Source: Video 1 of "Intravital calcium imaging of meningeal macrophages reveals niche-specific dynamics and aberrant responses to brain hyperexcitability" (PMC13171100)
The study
The authors use two-photon microscopy through a chronic cranial window, over intact dura covering the posterior neocortex, to record calcium signals in macrophages of the meninges in awake mice, head-fixed but free to run on a wheel. They study these cells at steady state and after a disturbance of brain activity.

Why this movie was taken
It is an example of the steady-state recordings, with no disturbance applied. Mice are adult Pf4-Cre:Ai162, which express the calcium indicator GCaMP6s in Pf4-positive meningeal macrophages (green, brighter when calcium rises). Blood vessels are labelled by intravenous 70 kDa TRITC-dextran (red). The authors class macrophages as perivascular (along vessels) or non-perivascular (in the interstitial space). Single panel; the printed clock (h:min:s) runs from 1 s to 14 min 59 s, with roughly 3 s between distinct frames. Recordings were registered to correct for shifts caused by locomotion. Scale bar 50 µm.

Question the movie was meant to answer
What calcium activity, if any, do individual macrophages show over time in undisturbed meninges, beside vessels and away from them?

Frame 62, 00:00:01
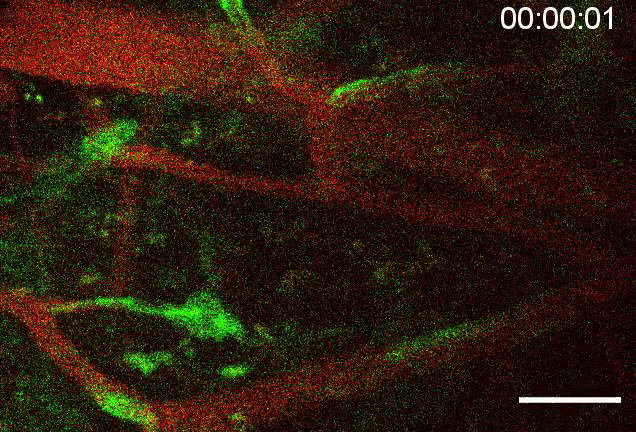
The dura holds a standing population of resident macrophages. Some lie along its blood vessels, and others sit in the connective tissue between them, where they sample fluid and clear debris. In other macrophages calcium can link surface receptors to motility or uptake, though in wounded zebrafish macrophage calcium transients did not appear to be required for chemotaxis or phagocytosis [PMC13206805]. What a rise means here is therefore open: it could report a signal from vessels, nerves or neighbouring cells. GCaMP6s reports that rise in Pf4-lineage macrophages. Its slow decay suits sampling every 3 s, though very brief events could be missed or blunted.

In this undisturbed tissue, both macrophage niches are occupied. Slender cells hug the vessel walls, including one beside a vessel junction and others along the lower branching vessel, an elongated form that fits a perivascular position. In the interstitium, a large cell body extends a long process toward a vessel fork, with two compact profiles nearby; these may be separate cells or parts of one cell crossing the focal plane. The dextran outlines a connected network of wide and narrow vessels, with little obvious spill into the spaces between.

Several macrophages are bright and others barely visible, but one frame cannot separate high calcium from greater indicator expression or better focus. Only changes within each cell over time will show which are active, and whether neighbours signal together.

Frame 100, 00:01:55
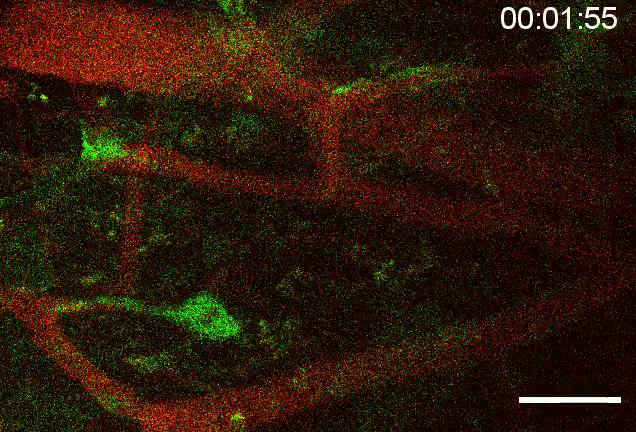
Individual macrophages raise and lower calcium on their own schedules in this undisturbed tissue. Beside the vessels, the cell at the lower-left bend is bright at the start, peaks near 0:21 and fades within the first minute. The long cell on the lower vessel also peaks near 0:21 but fades more slowly, while the junction cell stays high from about 0:33 to 0:40. At the large vessel, a strand-like profile and the body beside it surge together by 0:54; the body falls within about 10 s while the strand stays high past 1:20. A dim cell above the upper branch flashes at that same moment, from 0:54 to 1:00. Rises lasting tens of seconds outlast GCaMP6s decay, so they probably reflect sustained or repeated store release or calcium entry, perhaps driven by local ligands or vessel-wall movement.

In the interstitium, the large cell keeps a bright body, but its process brightens to about 0:24 and then loses more than half its signal by 1:55, so the process can change calcium without the body. The two compact profiles flare abruptly at 1:06 as one branched shape joined by a thin stalk to the body's underside, then fade over about 15 s, favouring parts of one cell.

Focus shifts may contribute, but staggered changes in different cells argue against a single shift or a field-wide wave.

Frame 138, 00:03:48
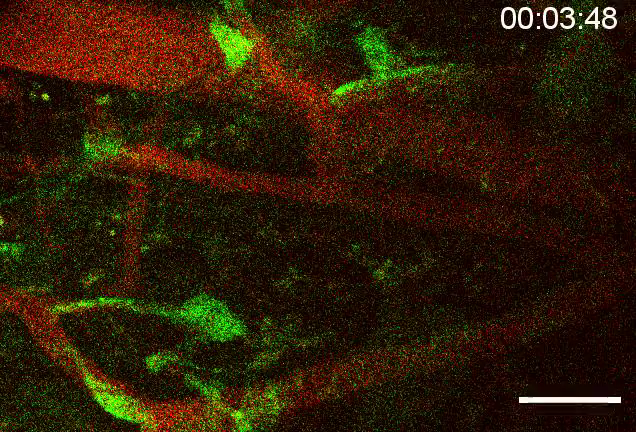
After a quiet stretch, broken by a brief spike in the large-vessel cell near 2:54, several macrophages raise calcium within about 40 s of each other, so activity here is less evenly scattered than before. The perivascular cell at the lower-left bend starts by 3:09, peaks near 3:23 and is still raised at 3:48. A broad macrophage that crosses the lower vessel near the bend switches on between 3:23 and 3:29. The cell above the upper branch lights up abruptly at 3:29, the slender cell touching that branch brightens modestly after it, and the large-vessel cell surges again at 3:48. The bend, large-vessel and upper-branch cells were all active earlier, so single macrophages can signal repeatedly.

The big interstitial cell's body and the upper-left vessel-end cell do not join, which argues against a whole-field focus shift. A shared cue, such as vessel-wall movement or a diffusible ligand, could recruit responsive cells, but so could chance; the scattered positions and onsets show no clear wave.

The compact interstitial profile brightens at 2:36 and again at 3:29, with its stalk to the large body briefly visible. A strand reaching up from the lower vessel appears as that profile fades, brightening from 3:32 to 3:41. The opposite courses suggest the strand is an arm of the vessel-crossing macrophage rather than part of the interstitial one.

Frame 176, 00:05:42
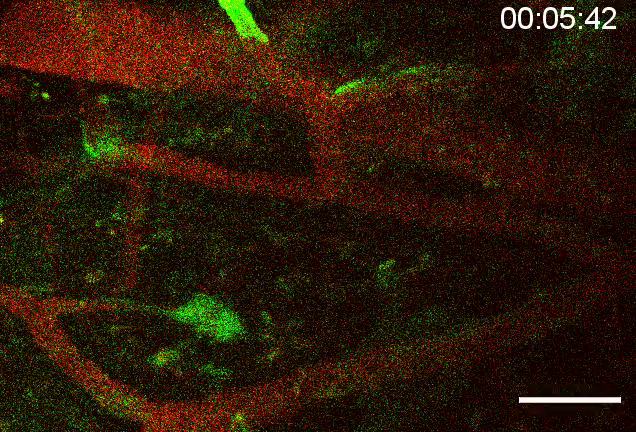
The cluster of raised calcium ends cell by cell, with no sign of spreading to quiet neighbours, while the large-vessel macrophage keeps spiking. The bend cell fades smoothly and is near baseline by about 4:15. The cell crossing the lower vessel loses its arm but stays raised around a bright spot beyond 5:00. The large-vessel cell falls by 4:02, fires again at 4:08 and is quiet by 4:20. The cell above the upper branch does the reverse: it goes dark at 4:08, returns by 4:20 and is lost by 5:03. That exchange makes a continuing cue shared by these two unlikely. If a shared cue recruited them at the start, each cell's own pumps and store refilling probably set how long the response lasts.

A new rise then begins at the large vessel. The body and the strand beside it brighten together at 5:11 to 5:14; the body is dark again by 5:23, while the strand climbs further and stays high at 5:42. The pair behaved the same way near 0:57, so they may be two regions of one cell, or touching cells, with a brief and a prolonged response. The strand already lay there faintly, so calcium entry or release fits better than migration.

In the interstitium, the large cell's body stays steady while its process dims toward the vessel, perhaps through local calcium decline or slight focus drift.

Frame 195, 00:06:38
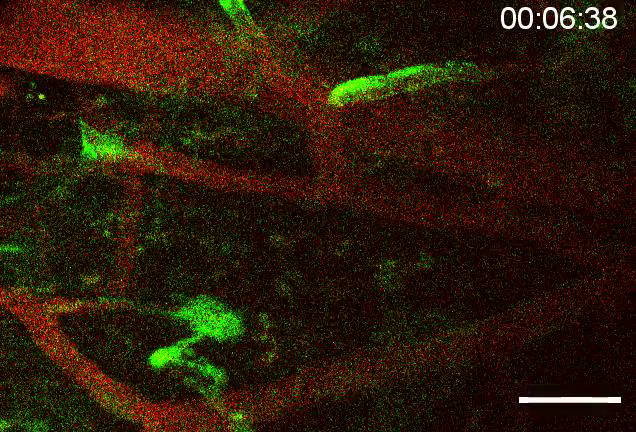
Calcium activity passes to different macrophages, and perivascular and interstitial cells differ in pace. Beside the vessel junction, the slender macrophage brightens steadily from 5:42 to about 6:16 and stays high to about 6:30 before beginning to ease. Its far end was already faintly visible, so its apparent lengthening is probably calcium rising along an existing process rather than growth. A climb this long suggests continuing calcium entry or repeated store release. The strand by the large vessel stays high until about 6:15, then dims, so its response lasted about a minute. The vessel-end cell, which skipped the earlier cluster, nearly doubles its signal between 5:45 and 6:20 and then falls. By contrast, a compact macrophage between the large vessel and the vessel-end cell flashes for only about 6 s, at 6:19 to 6:25, its first visible response.

In the interstitium, the compact profiles stay dim through 6:31, then flare at 6:34 as a branched shape linking the large cell's underside toward the lower vessel. This strengthens the case that they form one structure. Only the part of the large body that adjoins the stalk brightens with it; the far lobe, toward the process, does not. The stalk may therefore be an arm of a touching cell that crosses the body, or a semi-independent region of the same cell. Fast store release could explain the abrupt onset, though a focus shift could add to it.

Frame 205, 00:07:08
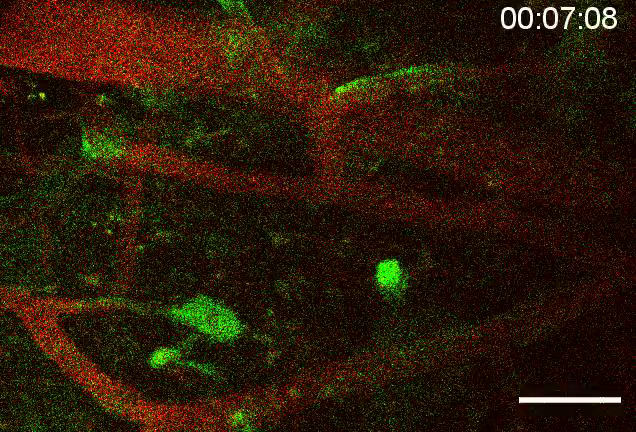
An interstitial macrophage roughly 30 µm from the nearest labelled vessels now fires its first clear calcium rise, so activity here does not require vessel contact. A faint patch already marked its place at 6:38. The rounded body brightens by 6:44, is intense by 6:47, peaks near 6:55 and eases by about a third by 7:08. Calcium signalling in a resident cell explains this better than a cell moving in. A fast onset and sustained plateau suggest store release followed by calcium entry, perhaps triggered by a local ligand such as ATP.

Meanwhile, other responses wind down. The junction macrophage fades gradually over about 25 s, slower than indicator decay alone, so its calcium probably falls slowly. The branched interstitial structure holds its calcium until about 7:00, with its stalk strongest near 6:43. The stalk and far branch then fall within seconds, while the bulbous end clears more slowly and is still raised at 7:08, so each region probably sets its own decay. The adjoining edge of the large body rises and falls with the stalk, while the rest of that body barely changes. These opposite changes between the rounded cell and its neighbours argue against one focus shift, though local drift may trim thin processes.

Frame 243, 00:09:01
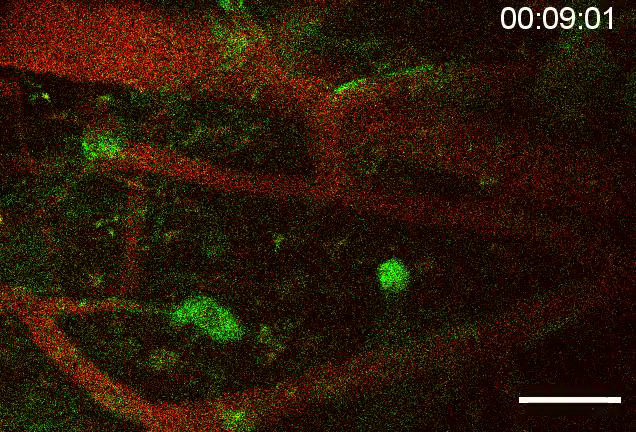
Most macrophages return to low activity, while the rounded interstitial cell keeps signalling and the large-vessel cell adds another spike. The rounded macrophage does not simply decay: it dims to about 7:40, recovers at 7:46, climbs almost to its first peak near 8:13, drops and rises again near 8:51, and is still raised at 9:01. Its place and outline hold through these swings, so repeated calcium release or entry on a raised baseline fits better than a focus change.

At the large vessel, the macrophage that has already fired several times begins brightening by 8:22, peaks near 8:37 and is almost back to baseline by 9:01. The slender and upper-branch cells beside it show no comparable rise, so this response needs no shared cue like the one proposed for the earlier cluster. The uneven gaps between its responses fit occasional local triggers or store release better than a regular oscillator. The cell crossing the lower vessel also brightens briefly, its arms showing at 7:13 to 7:19.

In the interstitium, the branched structure loses nearly all its signal by 7:26, leaving a faint patch, while most of the large body stays steady, again favouring separate calcium control.

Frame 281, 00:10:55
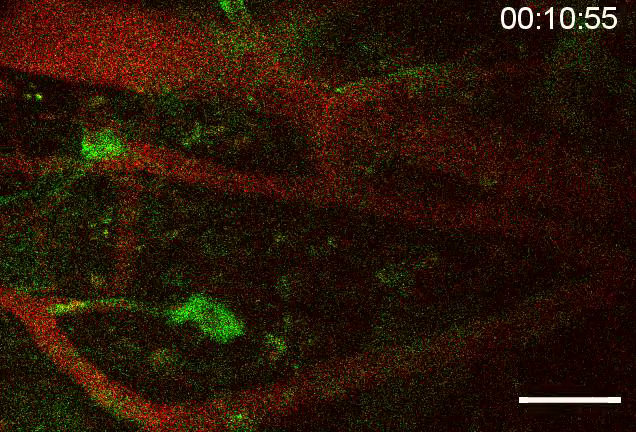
The rounded interstitial macrophage ends its long calcium response, falling clearly by 9:19 and reaching its faint starting patch by 9:40. It stayed raised, with swings, for about two and a half minutes, then dropped in well under one, probably as calcium entry or repeated release stopped and pumps cleared the rest. The large cell and nearby vessels barely change during the drop, so calcium decline is likelier than a focus shift. At the large vessel, the frequently spiking macrophage fires once more near 9:24, about 45 s after its last peak, showing how unevenly its responses are spaced.

The branched interstitial structure reactivates in sequence. At 10:03 its stalk and the adjoining edge of the large body light up; one frame later, at 10:06, the bulbous end reaches nearly its earlier brightness, and all of it fades over the next half minute. A rise that starts at the stalk and reaches the end about 25 µm away within 3 s looks like regenerative store release travelling outward. The cell crossing the lower vessel brightens at 10:03 too, and a diffuse patch appears next to the branches, so a small local focus change may contribute.

Near the vessel fork, the end of the large cell's process brightens from 10:36 to 10:55 while its body holds steady. This could be a local calcium rise at the vessel contact, or another cell there.

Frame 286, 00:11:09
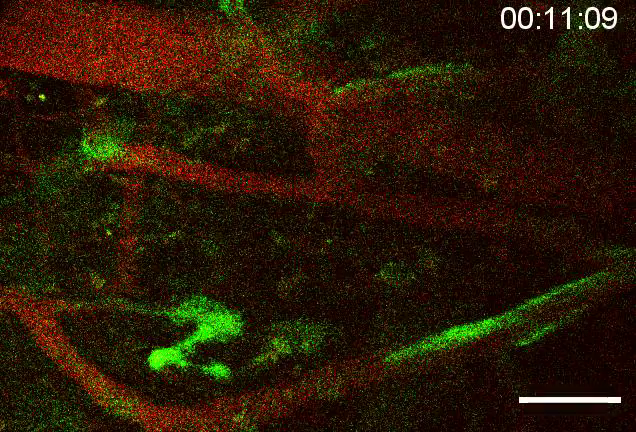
Calcium activity surges again in both niches, and in the interstitium it appears to travel outward through the branched structure. At 11:00 its stalk and the adjoining edge of the large body are bright while its far ends stay weaker. By 11:03 those ends are intense, and they remain so at 11:09. Reaching roughly 30 µm within seconds fits regenerative store release, and the brightened body edge favours one cell with semi-independent regions, though a touching neighbour remains possible. The diffuse patch alongside reappears at 11:00 as vessel outlines shift, so focus may contribute to the onset, but not readily to the later brightening of the ends.

Beside the lower vessel, a perivascular macrophage over 100 µm long lights up between 11:06 and 11:09, with a shorter parallel strand across the vessel. Nearly simultaneous activation suggests broad calcium entry or a wave too fast for this sampling. The slender junction macrophage rises more gradually, while the process tip at the fork fades by 11:03, a brief local response. A shared cue is possible, but onset times differ.

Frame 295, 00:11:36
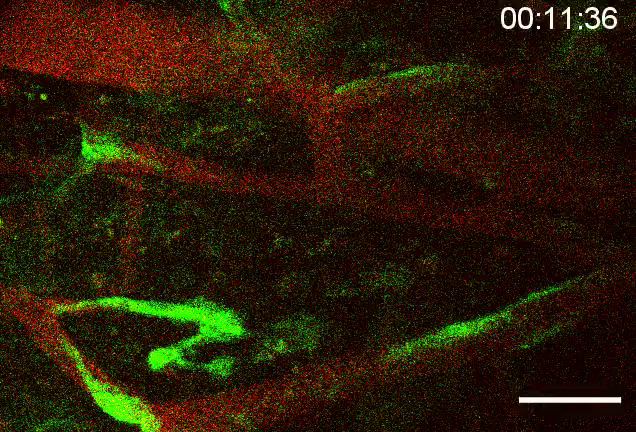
The large interstitial macrophage now raises calcium through its process as well as its branches, and a perivascular cell across the fork rises almost in step with it. Both respond twice. A weak first rise appears in the process and in the bend macrophage at 11:12 to 11:15 and partly subsides by 11:24; a full rise follows from 11:27 in both. In the process this second rise travels outward, from near the body at 11:27 to the vessel fork at 11:36, about 50 µm in some 9 s. A front of roughly 5 µm/s is gradual but compatible with store release relayed along an existing process, and far too fast for growth. Signal now runs continuously from branches through body to fork, strengthening the one-cell reading and suggesting that its regions can activate together as well as separately. The paired steps suggest a cue reaching both cells near the fork, though two steps could coincide by chance.

Beside the lower vessel, the long macrophage keeps calcium high in its main part, while its far end and the parallel strand dim after 11:30. Calcium may clear sooner in these thin parts, or they may have slipped slightly out of focus. The vessel-end cell's modest brightening and newly visible extension may likewise be partly focus.

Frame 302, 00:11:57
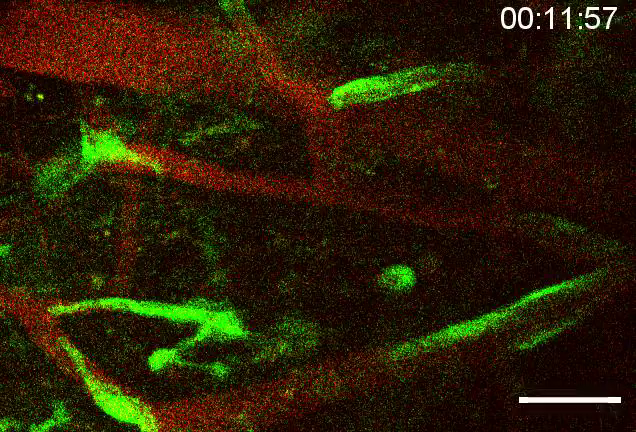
Calcium activity recruits still more macrophages in both niches. Beside the vessel junction, the slender macrophage begins to climb at its junction end from about 11:45 and intensifies sharply by 11:57, while its far half is still dim, so the rise is starting at one end of the cell and spreading. Its single line becomes two parallel strands, perhaps opposite edges of a cell wrapped around the vessel wall. The long lower-vessel macrophage never lost calcium in its main part; its far end and the parallel strand brighten again from about 11:47, by renewed calcium release or a small return of focus.

The vessel-end macrophage climbs throughout, from about 11:40, and the diffuse profile beside it becomes clearer by 11:51. In the interstitium, a rounded macrophage, probably the one active from 6:44, goes from a faint patch to bright between 11:54 and 11:57. Such a fast onset fits store release. The large cell and its process stay high, while one branch end thins and dims, so its regions again diverge.

A branched cell at the lower-left edge switches on between 11:36 and 11:42. The staggered onsets favour separate responses, though sharper vessel outlines at 11:57 mean focus may contribute.

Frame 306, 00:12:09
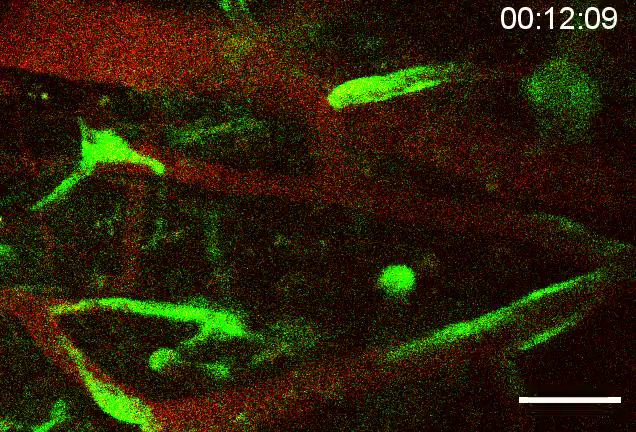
The rounded interstitial macrophage fires twice in quick succession: its first rise falls back by 12:00 and stays low at 12:03, then it surges past its earlier brightness by 12:06 and is still bright at 12:09. A small store release followed by a fuller one would explain this stutter, much as in the bend macrophage earlier. Its outline barely widens, so a calcium change fits better than movement.

Beside the junction, the slender macrophage's rise keeps moving along the vessel. Its middle reaches half-maximum near 12:02 and the stretch beyond only by about 12:10, a pace of roughly 2 to 3 µm/s. That is slow for a regenerative wave and may reflect calcium entry or stepwise release filling an existing process.

Beyond it, another profile about 35 µm across emerges from 12:03 and brightens through 12:09. Its blurred, rounded form suggests a broad, thin macrophage or one just outside the focal plane.

The vessel-end macrophage now shows a sharp process about 30 µm long where the diffuse profile lay, so that profile may have been part of this cell rather than a neighbour. This is too fast for growth; calcium filling an existing process or a local focus change is likelier.

The lower-vessel macrophage stays high, while the interstitial branch link weakens by 12:09, so the surge persists without synchrony.

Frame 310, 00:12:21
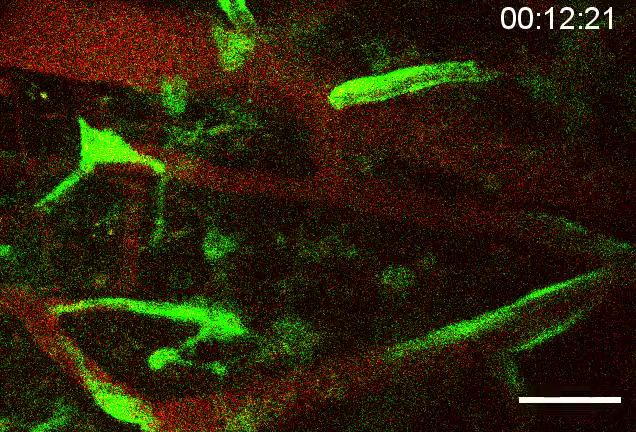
The surge keeps changing hands: two broad or rounded macrophages switch off as others switch on. The rounded interstitial cell starts falling by 12:11 and is faint by 12:18, so its second rise was a short burst. Store release followed by rapid pumping fits this better than prolonged entry. The broad profile beyond the junction macrophage is mostly gone by 12:14.

Beside the large vessel, the macrophage body that has spiked repeatedly fires again at 12:18. Within about 3 s the compact macrophage between this vessel and the vessel-end cell, last seen flashing alone at 6:22, brightens too. The two lie about 35 µm apart and may share a local cue, though one coincidence is weak evidence. The strand beside the large-vessel body starts to brighten by 12:21, and the cell crossing the lower vessel is raised from about 12:15.

The slow rise along the junction macrophage reaches its far end near 12:17, so the whole cell is now bright. The vessel-end macrophage shows a second process, about 35 µm long, descending along a faint strand seen earlier, and the interstitial branch link strengthens again. Calcium filling existing processes is plausible, but a slight tilt or focus shift could contribute to these gains and losses. The lower-vessel cell stays high.

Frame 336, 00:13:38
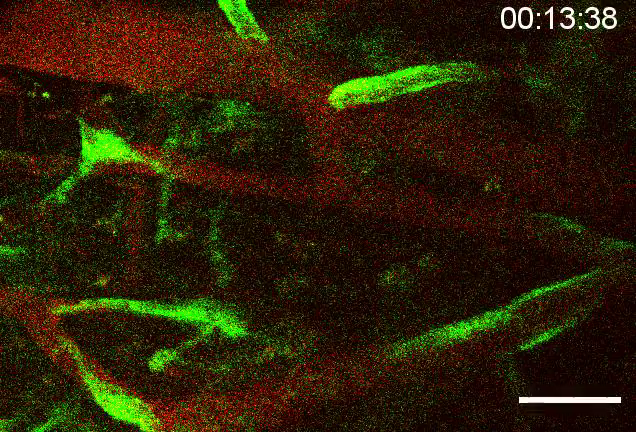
The interstitium now shows brief signals while several perivascular macrophages hold raised calcium. Between the vessel-end and large cells, an upper rounded profile about 15 µm across brightens by 12:24 and a lower one follows at 12:33. Both are nearly gone by 12:53, probably after short store release and fast pumping. A thin strand about 35 µm long remains at the upper site; a similar strand was faintly visible there in the first minute, so a dim process unmasked as the body fades is likelier than spreading.

The large cell's main process stays high, but its branches diverge: the bulbous end dips to 12:32, recovers abruptly by 12:38 and weakens again by 13:38, while the other end fades after about 13:10.

At the large vessel, the body and the compact macrophage near it end their joint response by 12:30. The compact cell rises alone at 12:47 to 12:56, then the two fire together a second time, the body at 13:14 and the compact cell about 3 s later. This modestly supports a shared local cue. The strand beside the body takes a different course, staying bright for most of a minute after 12:30 and fading slowly, and the cell above the upper branch holds a weak rise. The bend, junction and lower-vessel macrophages remain elevated, suggesting continuing calcium entry or repeated release, although better focus since 11:57 may contribute.

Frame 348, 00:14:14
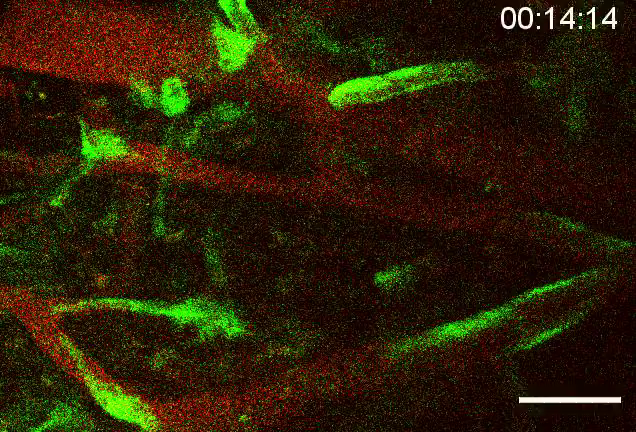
Three macrophages spread across both niches raise calcium within about six seconds, while the vessel-end cell and the interstitial branches wind down. The compact macrophage between the large vessel and the vessel-end cell brightens faintly at 14:08 and strongly by 14:11; the large-vessel body follows by 14:14. This is their third paired response, after about 12:20 and 13:17, which makes a shared local cue such as ATP more credible. The order varies: the body led by about 3 s at 13:14, and the compact cell leads now, so neither cell simply drives the other. Each has also fired alone, the body many times before 12:00 and the compact cell at 6:22. Their abrupt onset fits store release better than migration. The rounded interstitial macrophage also brightens more weakly, perhaps by coincidence.

The large interstitial cell's bulbous branch end fades to near baseline by about 13:56, well before its body, so the regions again diverge. The vessel-end cell's processes dim gradually, perhaps partly through focus. The junction, bend and lower-vessel macrophages remain high, suggesting prolonged entry or repeated release alongside these brief responses.

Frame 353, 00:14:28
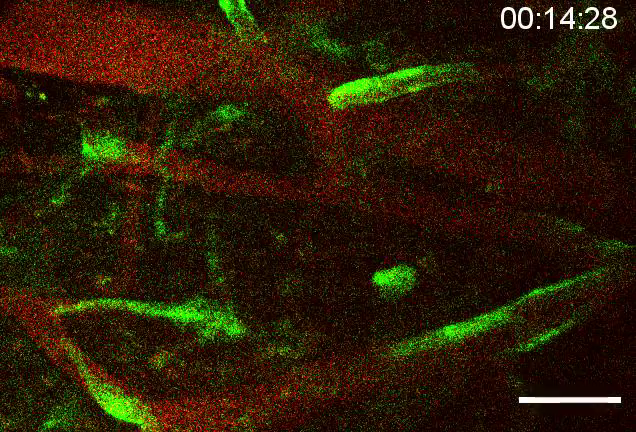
Two macrophages near the large vessel end their calcium responses almost together, while the rounded interstitial cell keeps climbing. The large-vessel body and the compact cell nearby stay bright to 14:17, drop sharply by 14:20 and are nearly lost by 14:23. Such short responses fit brief store release followed by rapid pumping. Their matched decline strengthens the case for a shared, transient cue, although brief local tissue displacement could also couple them. The cell above the upper branch takes no part. The strand beside the large-vessel body stays visibly raised, dimming only slowly as that body goes dark, so it is either another cell or a region with separate calcium control.

In the interstitium, the rounded macrophage brightens stepwise from 14:14 to 14:28, until its whole body is visible. This climb is slower than its earlier abrupt onsets, perhaps through gradual calcium entry, and its opposite course suggests a response independent of the pair's. The junction, bend and lower-vessel macrophages remain high, showing that sustained and brief signalling coexist.

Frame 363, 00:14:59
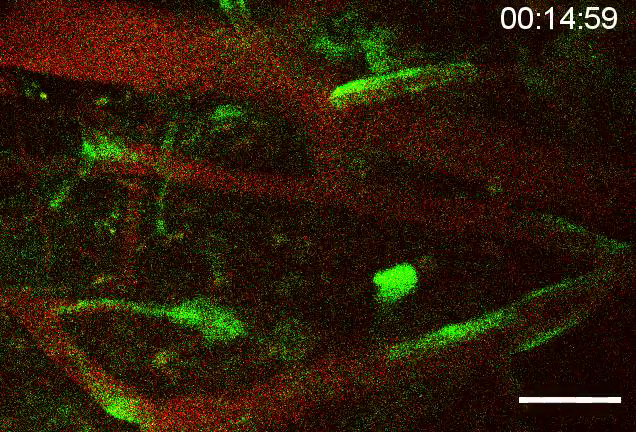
Calcium keeps rising in the rounded interstitial macrophage while several perivascular cells wind down. The rounded cell steps up between 14:38 and 14:44 and stays intense to the end, with little change in its position or outline. Its early, gradual climb followed by a plateau suggests store release joined by sustained calcium entry. The bend macrophage fades along its wall-hugging process, the vessel-end cell and the strand at the large vessel return close to baseline, and the junction macrophage dims more modestly. The large interstitial cell's process dims too. The long lower-vessel macrophage holds its level to the end, about four minutes after it rose, so cells differ in when they clear calcium, though slight focus drift may contribute.

Beyond the junction macrophage, the broad profile seen near 12:09 returns at 14:38 to 14:44 and fades by 14:50. The cell above the upper branch lights up by 14:53 as a branched shape, its first strong response since about 5:00, while the large-vessel and compact cells stay dark, so it signals independently of that pair.

Overall, macrophages beside vessels and away from them signal spontaneously, repeatedly and mostly independently in this undisturbed tissue, with both brief and prolonged responses. What triggers them remains unknown.

